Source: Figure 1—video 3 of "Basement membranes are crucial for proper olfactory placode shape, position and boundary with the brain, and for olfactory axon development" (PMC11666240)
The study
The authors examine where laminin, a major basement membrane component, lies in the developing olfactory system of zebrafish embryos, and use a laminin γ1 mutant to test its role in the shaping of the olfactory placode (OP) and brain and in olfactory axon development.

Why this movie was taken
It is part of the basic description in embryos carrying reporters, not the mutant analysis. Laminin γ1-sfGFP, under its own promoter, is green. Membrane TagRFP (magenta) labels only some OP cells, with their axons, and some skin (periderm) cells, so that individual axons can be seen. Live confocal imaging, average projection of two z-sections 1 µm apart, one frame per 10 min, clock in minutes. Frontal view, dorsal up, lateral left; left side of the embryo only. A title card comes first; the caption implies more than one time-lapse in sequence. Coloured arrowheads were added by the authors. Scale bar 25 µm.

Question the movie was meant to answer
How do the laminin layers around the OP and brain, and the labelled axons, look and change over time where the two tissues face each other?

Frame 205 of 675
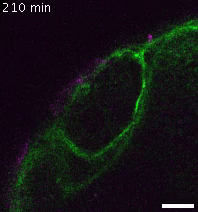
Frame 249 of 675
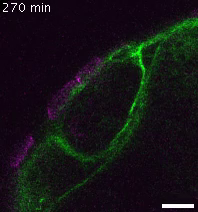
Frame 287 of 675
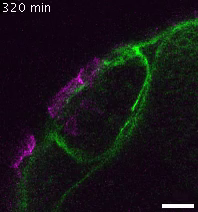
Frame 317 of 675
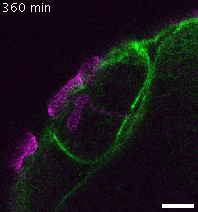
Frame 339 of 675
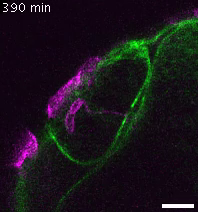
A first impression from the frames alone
The exit point appears as a site the OP sheet never fills, which then widens before any labelled axon is seen there. Frames: while laminin γ1-sfGFP sharpens on both flanks from about 190 min, one site stays dim. It becomes a clear break by 310-330 min and stays roughly 5-10 µm wide with sharp ends. A labelled axon is seen reaching it only at 340-360 min. Knowledge: barrier crossing is often pictured as breaching a finished sheet, and earlier work places OP axon tips at the brain wall early. Inference: the OP sheet may assemble around pre-existing unlabelled axons or cell contacts, so the exit would be a failure of closure followed by widening rather than a breach.

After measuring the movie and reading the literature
Axon exit hole is left during sheet building
In one zebrafish embryo the spot where a smell-sensing axon later leaves its tissue stays poor in laminin while the wrapping forms on both sides, as the authors already report; the claimed widening is not sustained, and whether the spot was ever truly empty, or is held open by axons, is untested.

Causal tests first: whether axons hold the exit open, and whether the site is empty in three dimensions, could not be tested. The paper's other laminin time-lapse did not clearly repeat 'never filled'.

As the olfactory placode (OP) rounds up it becomes wrapped in laminin, and its axons must leave through that wrapping. The first reader proposed that the exit is a place the sheet never fills and that it widens before a labelled axon is seen there.

The dim site is real in this embryo. Between a dorsomedial streak and a ventral arc, one place is darker than the neighbouring sheet at 25 of 25 time points from 190 to 430 min, at 0.13-0.29 of the dorsal flank. 'Never' is too strong. In 5 of 5 early time points (190-230 min) the site is slightly brighter than the haze on the brain side; only from 240 min is it at or below that haze, in 19 of 20. A thin early layer is therefore possible.

Sustained widening is not supported. Scaled to its flanks the gap seems to grow, but at fixed brightness it narrows from 11-14 µm to about 5 µm at 280 min and then rebounds to 8-9 µm. The rebound passes at one threshold (p 0.03) and fails at another (p 0.12), with windows chosen afterwards; no focus jump was seen.

The axon beside the sheet becomes clear at 340-350 min, while reporter brightness in its cell body and in skin rises five- to sevenfold. It may have been there earlier, unseen. Sparse labelling in the source and earlier work (PMC5561127) put axon tips at the brain boundary during coalescence, which makes contact before sheet assembly plausible, not shown.

The second embryo (videos 2 and 4) has an exit interruption, as several holes through depth. Its section looks nearly continuous at 33-63 min, and the darkest point along its sheet lies near the marked height at only 4 of 13 times.

The source reports the main point and names this movie: interruptions are present near axon tips as the OP sheet starts to form, and the exit arises by incomplete assembly, not perforation. Figures 2 and 6 and the Figure 6 supplement add no exit width. What remains is a width measurement that argues against the added claim. This is a sound reading of a published result, with low remaining interest.

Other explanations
1. A thin or complete sheet forms, then is locally perforated or thinned. For: early residual above haze (5 of 5), video 2 near-continuous before a break at about 73 min, small rebound in the main movie. Against: site at 0.24-0.29 of the dorsal flank from 190 min and no stage with equal brightness. About 18%.
2. Optical-section effect: a patchy sheet moving through a 1-2 section slab. For: the video 4 stack has several interruptions that differ between slices; the darkest point wanders in video 2. Against for the main gap: 240 min persistence; against for the rebound: no unusual decorrelation at 290 min. About 12% for the gap, 40% for the rebound.
3. Axon- or tension-driven widening. For: rebound at 290-330 min coincides with first sight of the proximal axon. Against: not sustained, p 0.03 and 0.12 by threshold, axon onset confounded with reporter. About 12% for the rebound.
4. Display scaling: step at 140 min only. Rejected.

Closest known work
Nearest: PMC11666240 (source; opened): same movie, same event, same interpretation. Left as new: only a width-over-time measurement, which argues against the added widening claim.
PMC5561127 (opened by passages): OP axon tips stay on the brain wall while somata move away; pioneer axons cited as leaving by 20 hpf. Same contact-first idea; passages returned show no live laminin or OP sheet gap.
PMC2857861 and PMC2936880 (not opened; listings only): neuroepithelial basement membrane as boundary; mouse OSN axon fasciculation. No exit-gap formation in the text seen.

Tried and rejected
Polar sheet trace jumped to the brain sheet or OP interior; replaced by a polynomial path. Half-depth width suggested widening; fixed thresholds showed narrowing then a small rebound. Automatic tracing of video 2 was unreliable and was replaced by hand-placed paths, whose minimum did not stay at the exit. Axon-first against gap-first order rejected as a test because red rises five- to sevenfold. Display step checked and excluded; focus jump at 290 min checked and not seen.

